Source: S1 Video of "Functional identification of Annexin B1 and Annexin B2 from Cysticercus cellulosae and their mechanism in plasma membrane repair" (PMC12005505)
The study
The authors express the parasite proteins Annexin B1 and B2 and test several of their properties. In one part they wound cultured mouse C2C12 muscle cells with a laser, with or without annexin transfection and with or without calcium in the medium, and follow a membrane dye.

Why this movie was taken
It is a control, showing ordinary, untransfected C2C12 cells in medium with Ca2+ (fluorescence view; a bright-field view is a separate file). Green is FM1-43, a dye in the medium (1.6 µM) that fluoresces when it is in membranes and can enter a cell through a membrane wound. A 405 nm laser is aimed at a 1-2 µm circle (stated damage time 40 s); the blue arrow marks the injury site. Its drawn position differs between the first and last frames. Single panel, confocal, 60x objective. Three images before injury, then one every 10 s for 6 min; the printed clock (min:s) runs from -00:30 to 06:00, with injury at 0. Printed scale bar 5 µm.

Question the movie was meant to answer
Does the FM1-43 signal change in the cells after the laser injury, where, and with what time course?

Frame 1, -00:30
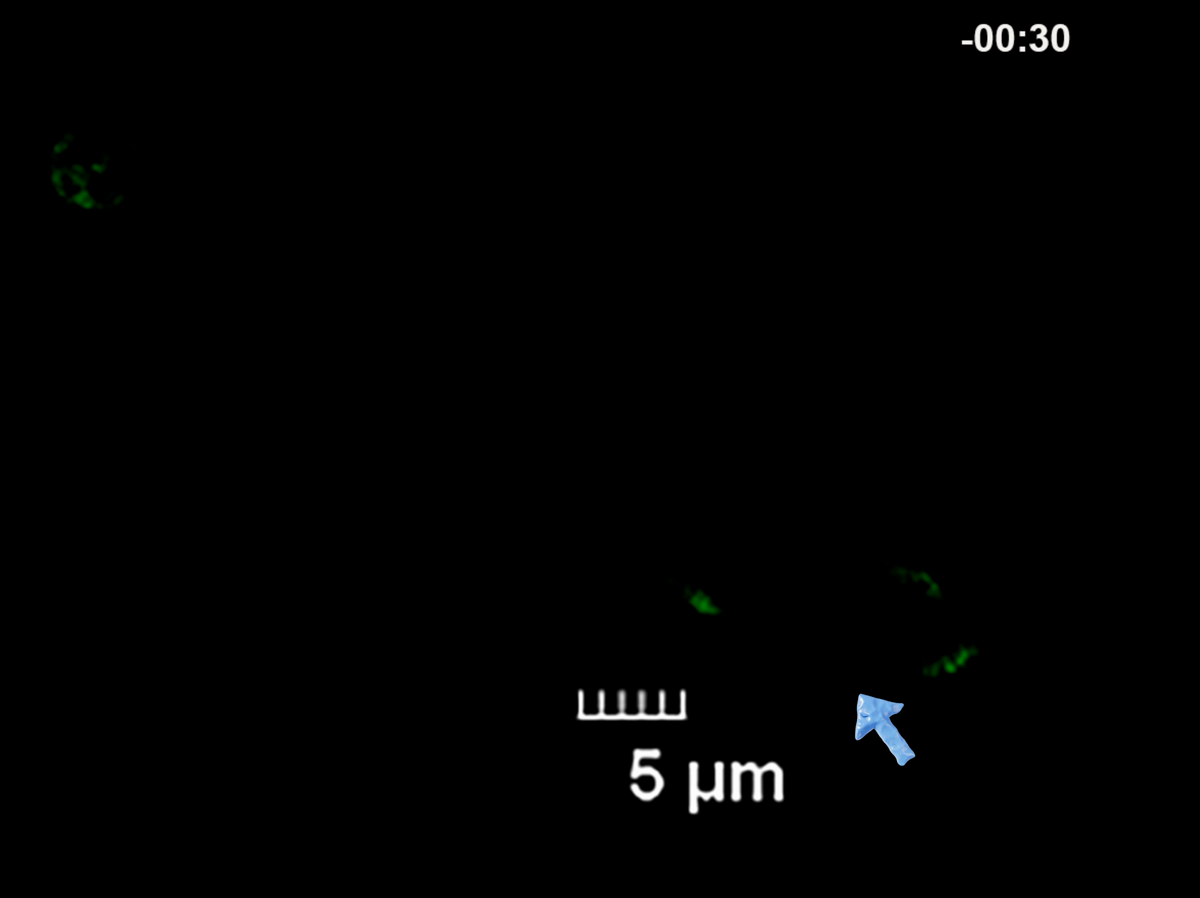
This is a C2C12 cell, a mouse myoblast, whose plasma membrane keeps millimolar Ca2+ outside and a cytosol with roughly ten-thousand-fold less inside. Muscle cells tear their membranes under mechanical load, so they are well equipped for resealing. In other work on myoblasts, Ca2+ entering through a laser wound brings the cell's own annexin A2 to the damaged membrane and to dysferlin-bearing vesicles within seconds (PMC7565960). This cell carries no added parasite annexin, so the control tests native repair with Ca2+ available.

FM1-43 fluoresces little in water and brightly in lipid. It inserts into the outer leaflet but crosses intact bilayers poorly; through a wound it would reach the abundant internal membranes. In comparable assays a plateau in dye gain is read as resealing and an unabated rise as failure (PMC7432481), although dye saturation could also produce a plateau.

Thirty seconds before injury, the cell holds little FM1-43, in three granular patches at the marked end and a loose cluster far from it. In the bright-field view of the same moment all lie on one elongated cell. The three patches border a smooth, granule-free bulge of the cell margin, the nucleus with its nucleoli lies beyond the bulge, and the far cluster sits in a rounded body at the tip of the opposite process. The patches are probably endocytosed dye in vesicles, though folded surface membrane is possible.

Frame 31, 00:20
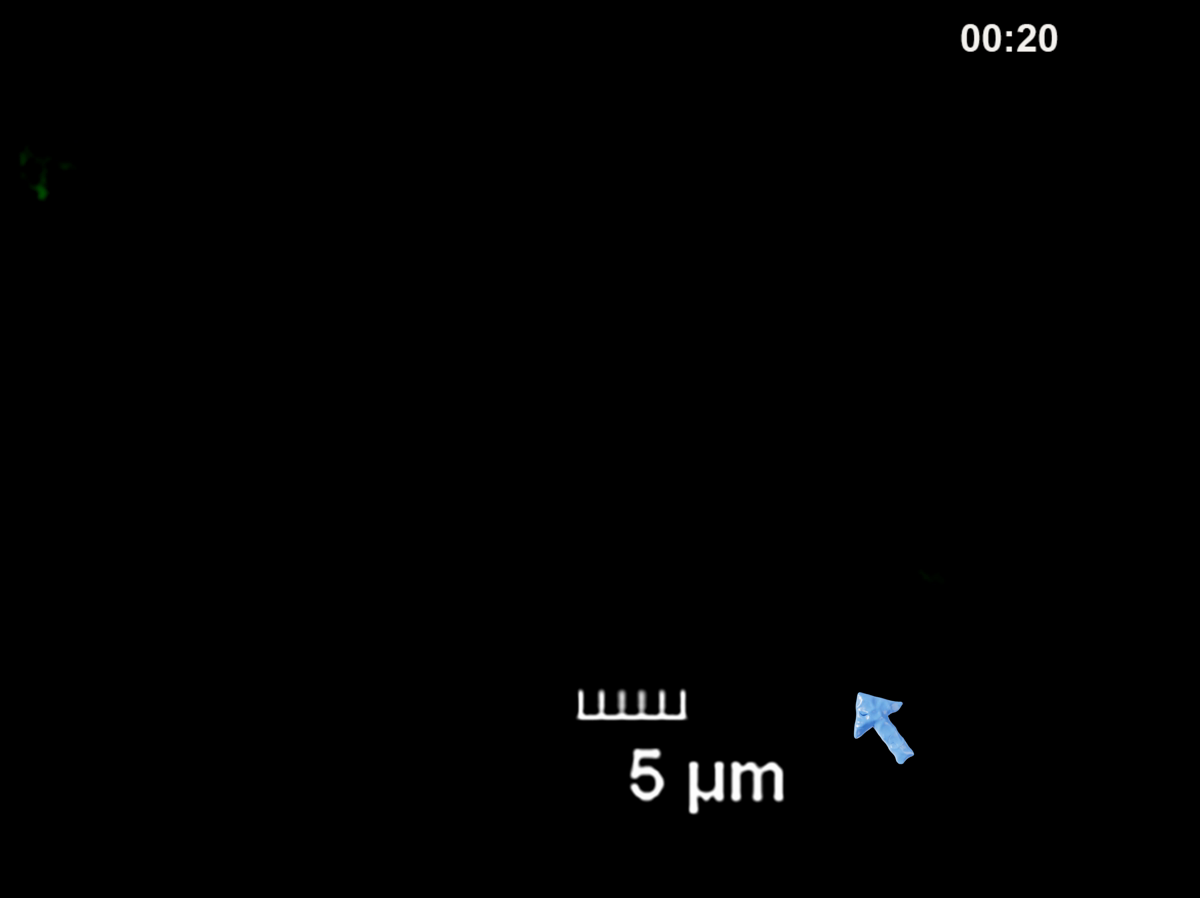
The wounded cell shows no net FM1-43 gain in the first 20 s, so nothing here reveals a wound open to dye, or how fast it might reseal. Before injury the far body held steady, but the marked end gained about a quarter of its signal in 20 s and the patch along the inner side of the bulge gained most, so some dye uptake was already under way. By 00:00 all three patches at the marked end have vanished, and the far body of the same cell keeps about a third of its signal.

The bright-field view keeps the same granules in place after the signal goes, shifted less than a micrometre, so retraction or shedding of those membranes does not explain the loss. More probably the laser exposure bleached dye in this cell, with some refocusing, especially where the far body changes its look. The Ca2+-free movie shows the same loss in its target cell but not in a neighbour, which argues against a field-wide display change. In bright field the margin beside the mark is newly indented by 00:00 and the opposite margin begins to bleb, so the cell was damaged. The barely visible trace at 00:20 lies at one old patch and is too weak to establish entry.

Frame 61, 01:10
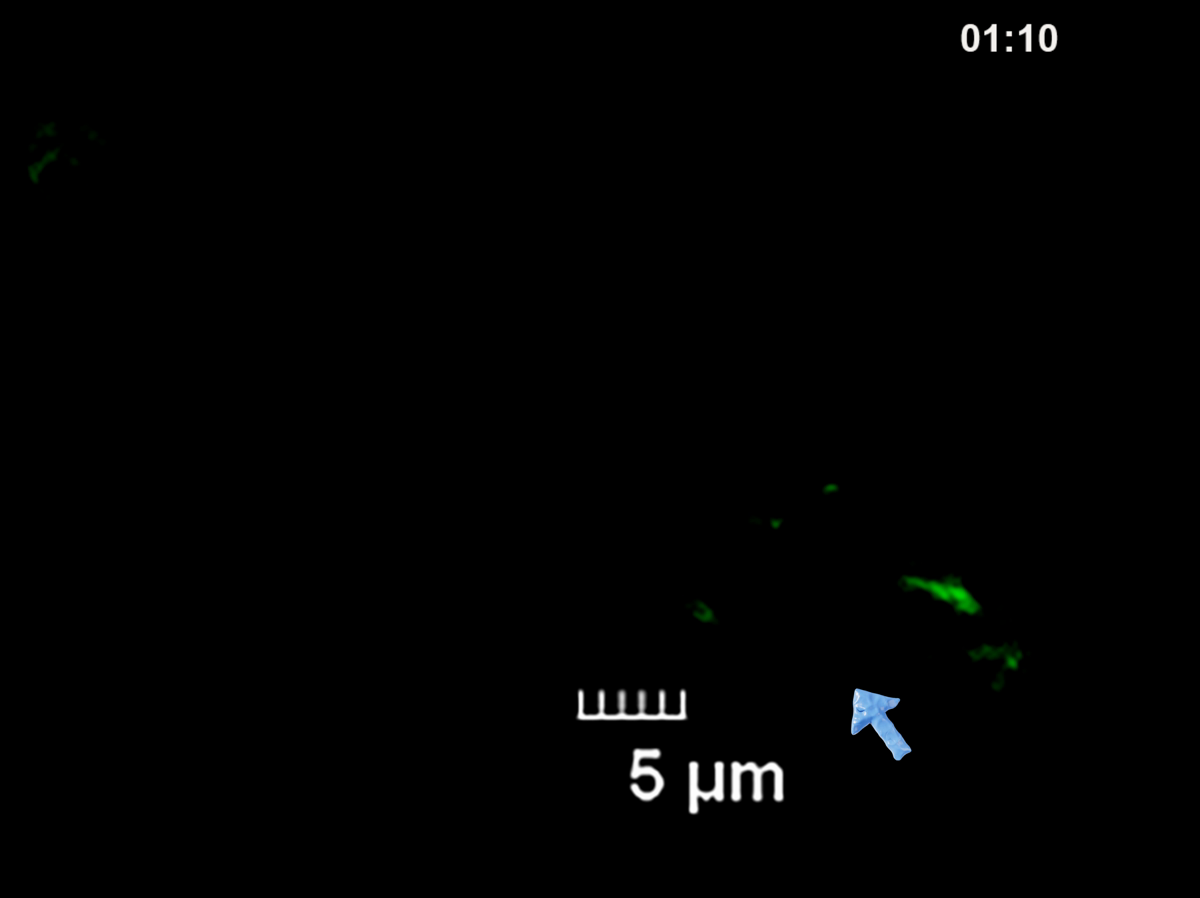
The injured end of the cell now probably takes up FM1-43 from the medium, and is still taking it up at 01:10. From 00:30 an elongated patch on the inner side of the bulge brightens steadily. The neighbouring patch, at the base of the narrow process, follows, then the smaller one across the bulge by 00:40, and faint spots by 00:50-01:00. The far body of the same cell stays dim, so uptake is concentrated at the injured end and a field-wide rise in dye or laser power is unlikely, though local refocusing could contribute. The trace I discounted at 00:20 may therefore have been the start of this uptake.

Dye entering through a wound would bind ER and vesicle membranes. The patches lie on granule-rich cytoplasm around the smooth bulge seen in bright field, which stays dark because it holds few membranes; the nucleus lies farther from the wound. Ca2+-triggered endocytosis could also load vesicles without an open hole. In bright field, clear blebs have swollen from the opposite margin, probably from pressure or Ca2+ acting on the cortex. The arrow tip stays dark because it points from just outside the cell. In bright field the arrow is drawn about 4.5 µm away, next to the neighbouring patch, so the wound is probably nearer that patch. With no plateau yet, nothing here shows completed resealing.

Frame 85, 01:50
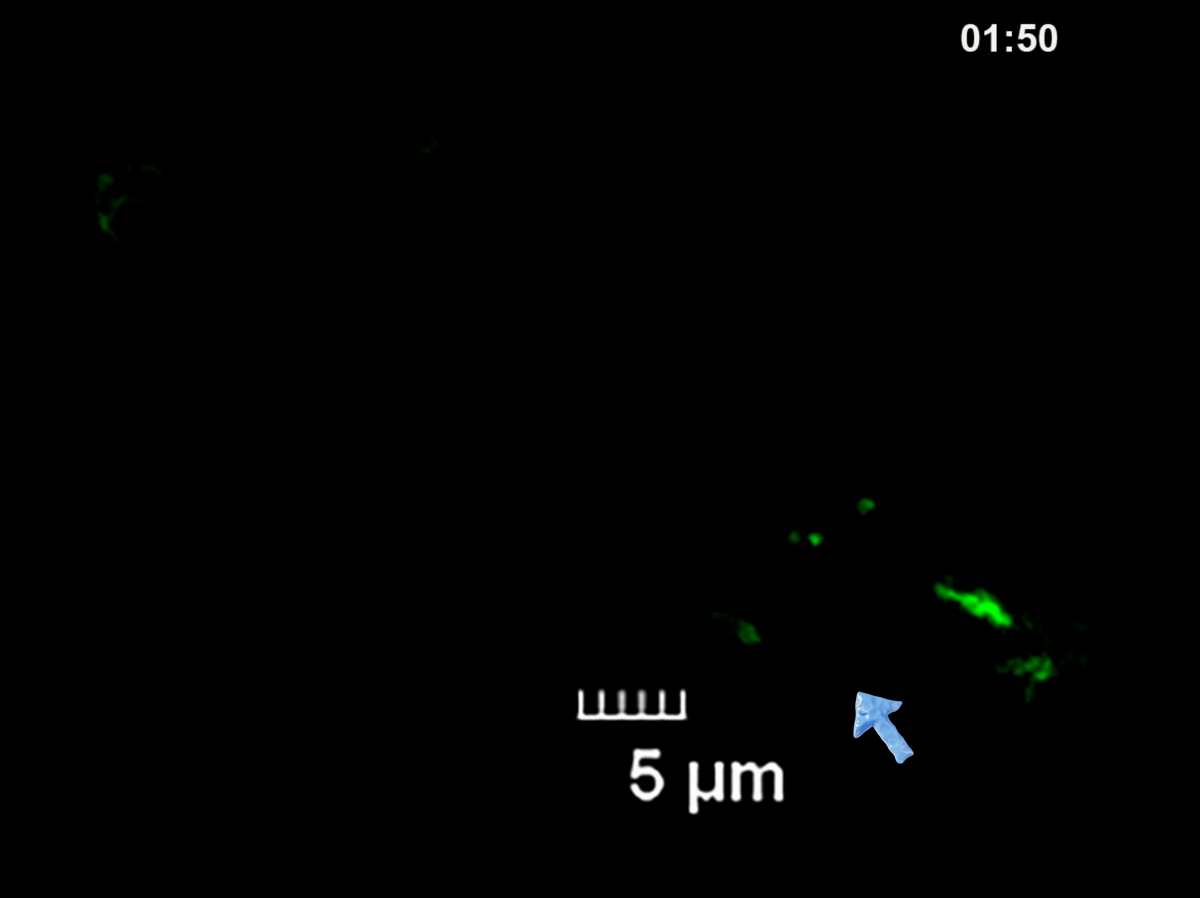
The injured end keeps gaining FM1-43, so uptake or internal spread of the dye has not stopped by 01:50; its summed signal has risen by about three quarters since 01:10. The elongated patch brightens until its core is at the top of the display range, which could hide a plateau there. The dimmer patches are more informative: the neighbouring patch doubles, the one across the bulge fills in, the small spots strengthen, and faint granules appear beyond the neighbouring patch. The far body of the same cell stays dim, which still argues against a field-wide rise.

The same patches intensify and few new ones appear, as expected if dye is binding existing ER or vesicle membranes in the granular cytoplasm around the bulge. A wound still leaking, dye redistributing after closure, or ongoing endocytosis would all look similar, so resealing remains unproven.

The nucleus and injured end drift together, while the far body moves farther and comes roughly 1.5 µm closer to them, so the far process is probably shortening or tilting. The arrow barely moves, so it no longer marks the same spot on the cell.

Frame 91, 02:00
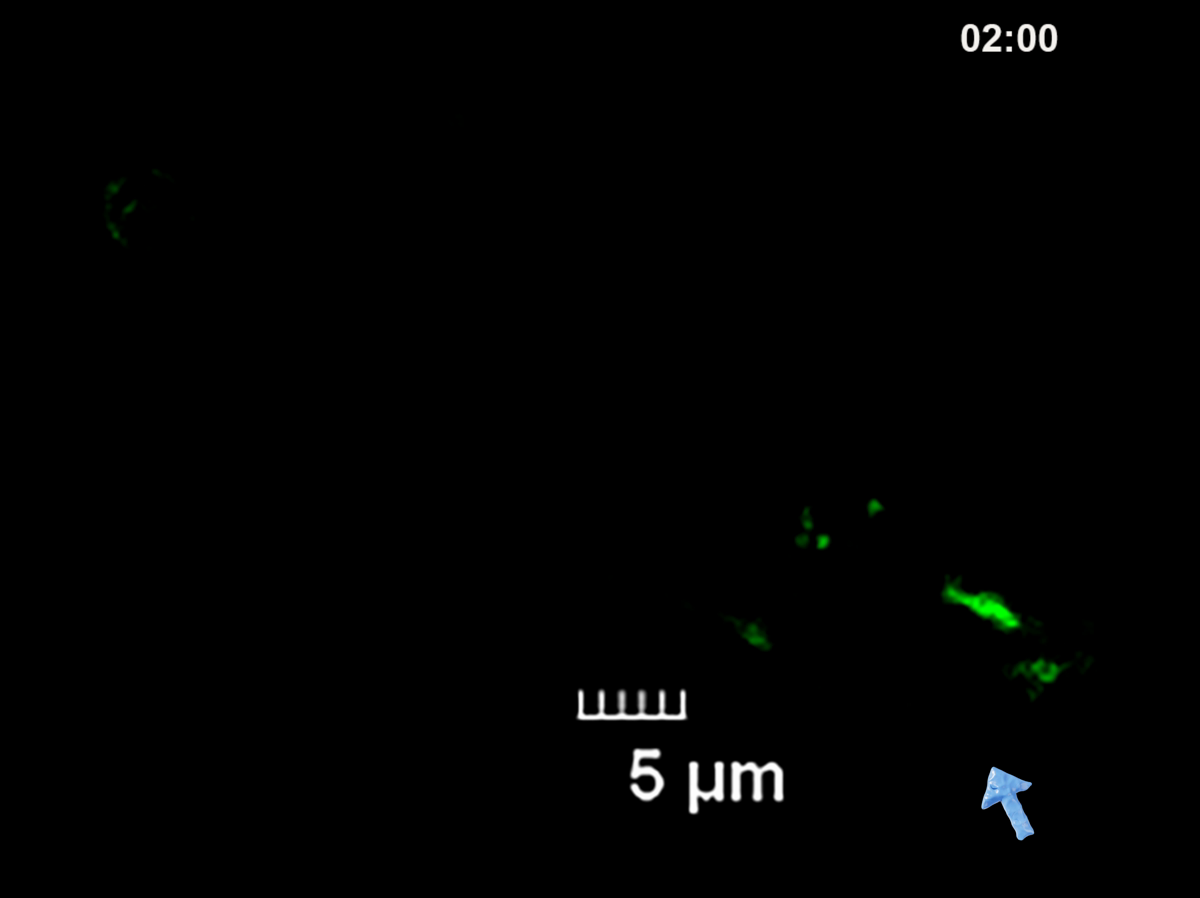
The injured end still gains FM1-43 in the same internal membranes, by about an eighth over these 10 s, no slower than in the preceding intervals. One new spot joins the small pair across the bulge, while the pair looks about as bright as before. The dimmer patch beside them, well below the display limit, gains about a third, so this interval gives no sign of a plateau. The new spot is probably a vesicle that has taken up dye or moved into the optical section; a single image cannot separate these. The neighbouring patch now shows a small curled loop, perhaps dye outlining a swollen vesicle or folded ER, though slight refocusing could reshape it too.

The elongated patch also gains, but its core is clipped. The far body of the same cell stays dim.

The arrow jumps about 7 µm while the cell shifts only about 0.4 µm, so it has been redrawn, probably to follow the cell's earlier drift of about 4 µm. Distances from its tip, including my earlier ones, cannot reliably locate the wound.

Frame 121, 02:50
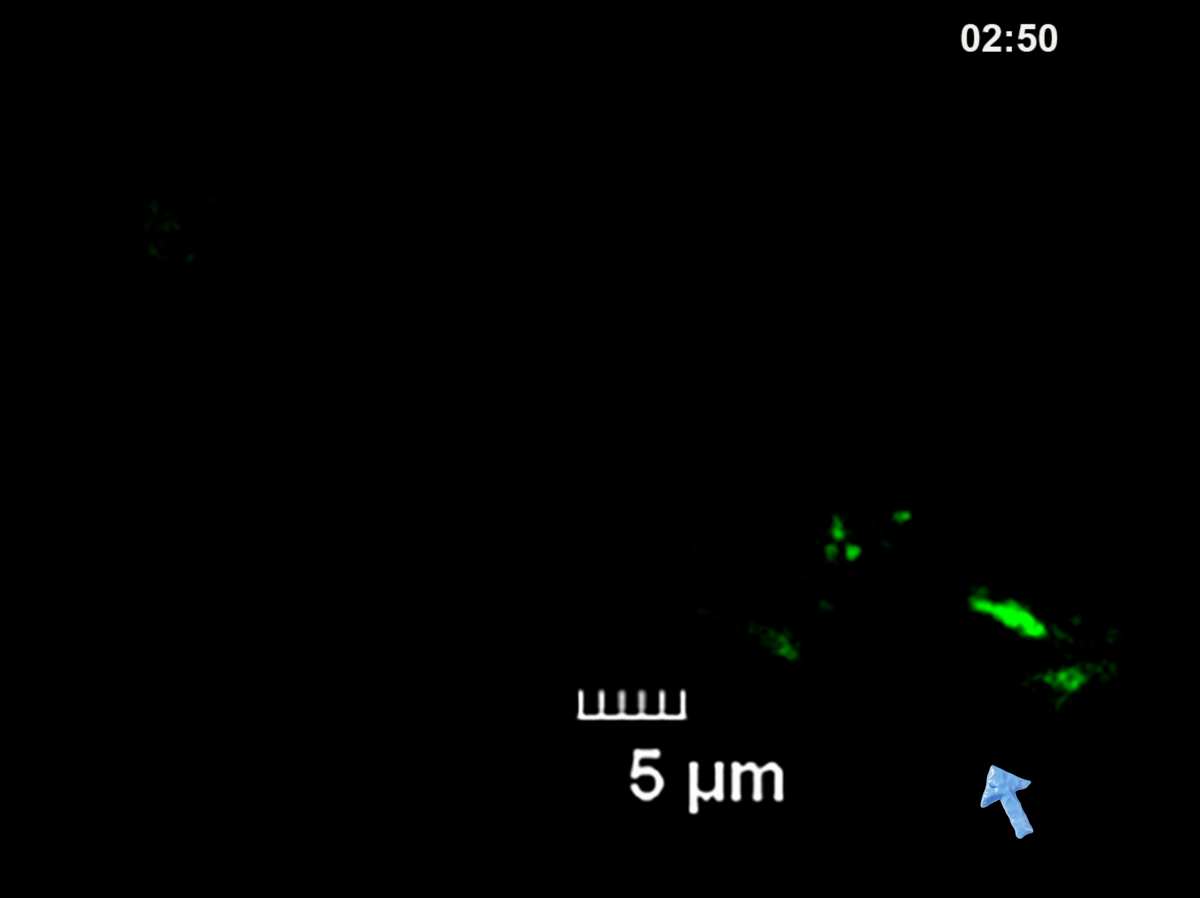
The injured end still gains FM1-43, about a third more signal over 50 s, though more slowly than before 01:50. The gain is shared but uneven: the trio roughly doubles, led by its upper spot, the neighbouring patch gains about half, and the dim patch about a quarter. Weak granules persist around the neighbouring patch and begin between the trio and the dim patch. The partial slowing would fit less dye entering through a resealing wound, but also membranes nearing equilibrium with dye or leaving focus. The elongated patch also gains, and more of its core is clipped, so part of the slowing may be hidden there.

The curled loop narrows and becomes granular, with only a small gap left at 02:50, so a lasting swollen vesicle looks less likely than folded membrane or vesicles changing shape or focus.

The far body of the same cell fades to about a third of its signal as the cell keeps drifting. In bright field that end is going out of focus while the granules near the wound stay sharp, so focus probably contributes; bleaching could add to it. This weakens the far end as an internal reference.

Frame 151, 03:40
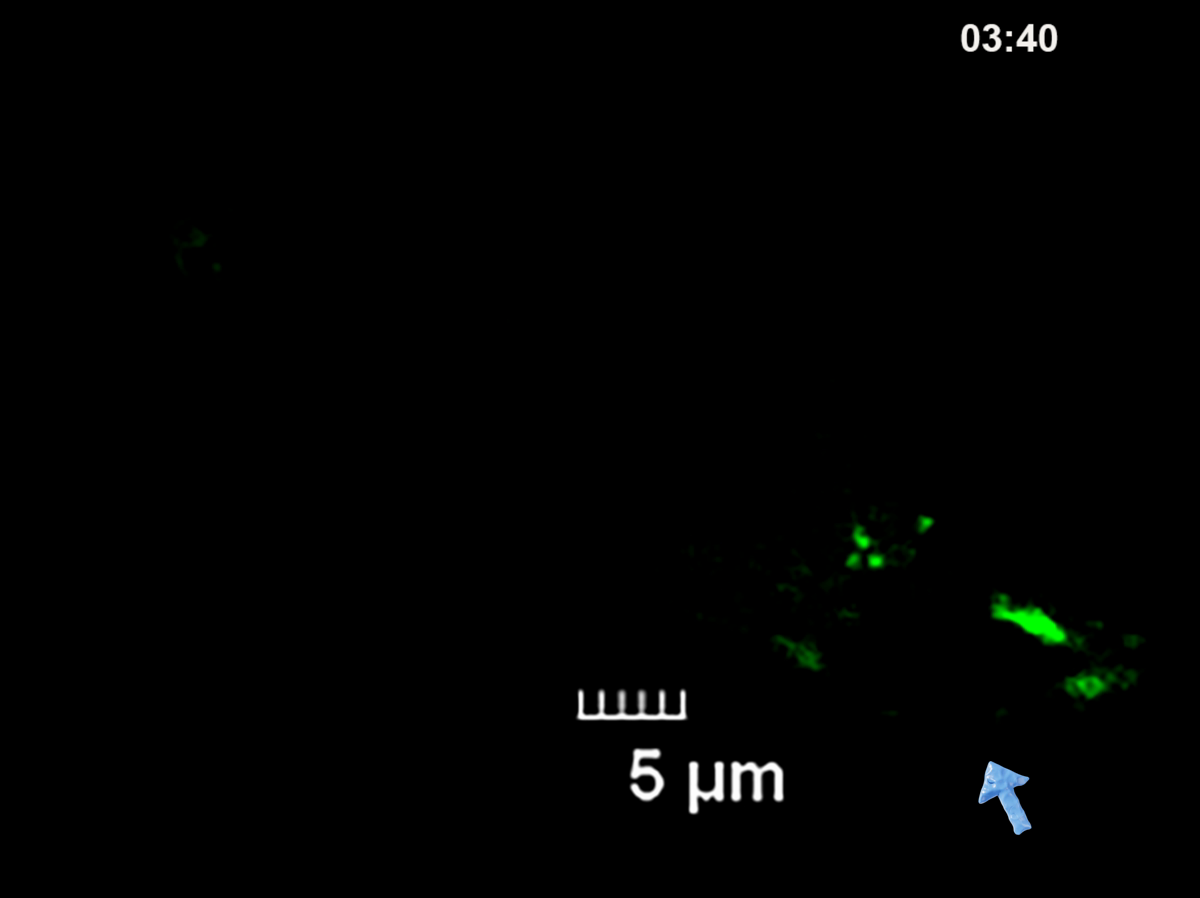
FM1-43 now reaches more of the injured end's internal membranes, while the patches already labelled diverge. From about 03:10, faint granules and short strands fill in around the trio and toward the dim patch, in the granule-rich cytoplasm between the bulge and the nucleus. The trio gains nearly half and its brightest points reach the display limit by 03:40. Two weak specks lie on the outer edge of the smooth bulge and may be dye in or just under its plasma membrane.

The dim patch becomes more diffuse, with a lower peak but slightly more total signal. The elongated patch gains less than a tenth, though its core is clipped, and the neighbouring patch about 15 percent. Such uneven gain fits dye spreading through ER or vesicles away from the wound, whether from a remaining leak or from dye already inside, so it does not show whether the wound has closed. A slow focus change could also reveal these granules; the cell still drifts by about a micrometre.

A small dark-centred ring is clear in the neighbouring patch by 03:30-03:40. A swollen vesicle is possible again, though folded membrane or clustered vesicles remain so.

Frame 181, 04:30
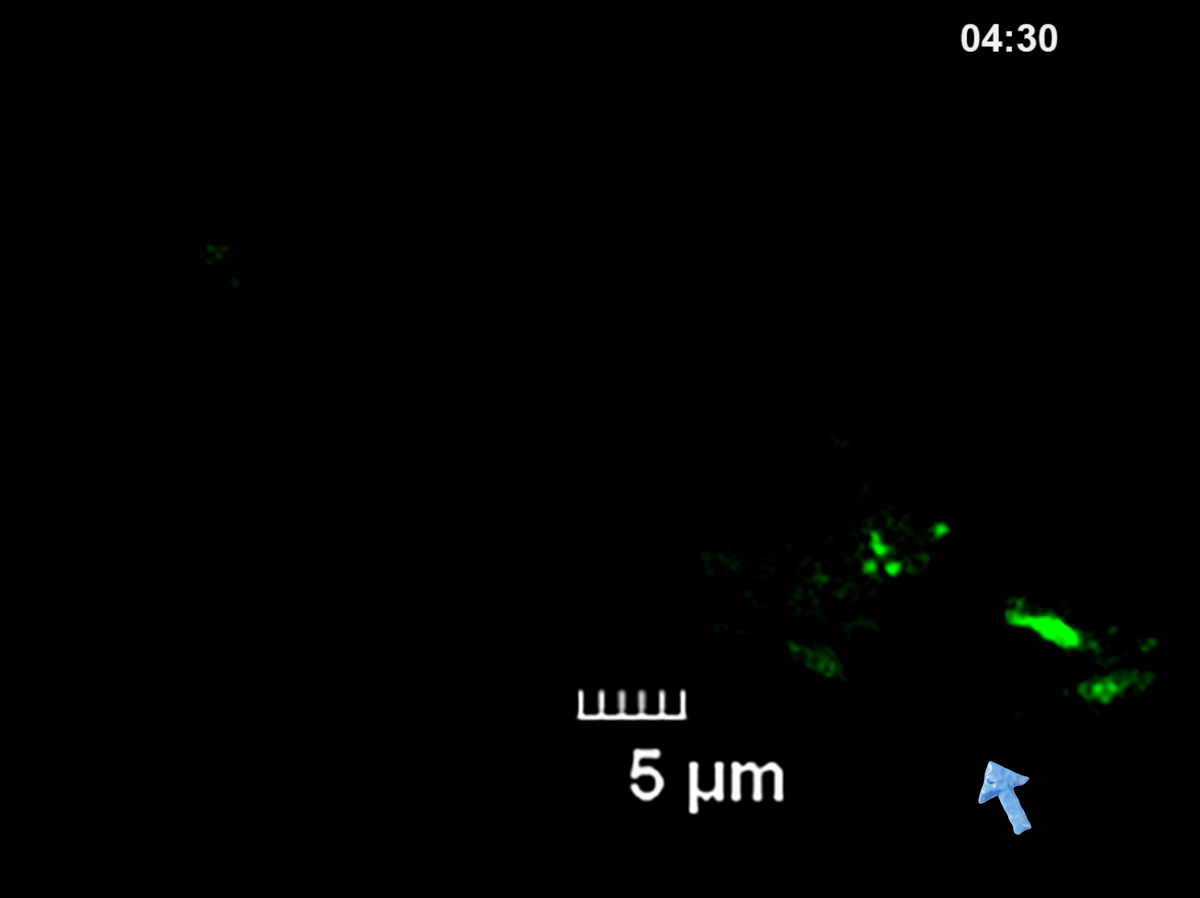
The injured end's dyed membranes keep spreading outward at low intensity, while most of those labelled first gain little. From about 04:00, the granules and short strands between the trio and the dim patch thicken into a loose mesh whose summed signal roughly triples. By 04:30 they reach farther from the bulge toward the nucleus, and a very faint curved strand shows beyond the trio. A mesh suggests ER or crowded small vesicles filling with FM1-43. Dye already inside could be redistributing, but the total signal still rises by about 14 percent, so a slow leak or endocytosis may also be adding dye; slight refocusing could look the same.

The dim patch holds steady, the neighbouring patch gains about a tenth, and the elongated patch stays clipped. The trio gains about a quarter even though its spots are now partly clipped too. Resealing is still not shown. The far body stays faint and the cell keeps drifting.

The ring in the neighbouring patch keeps a central gap but gains other tiny gaps around it, so clustered vesicles or folded membrane now fit better than one swollen vesicle. The specks on the outer edge of the bulge fade.

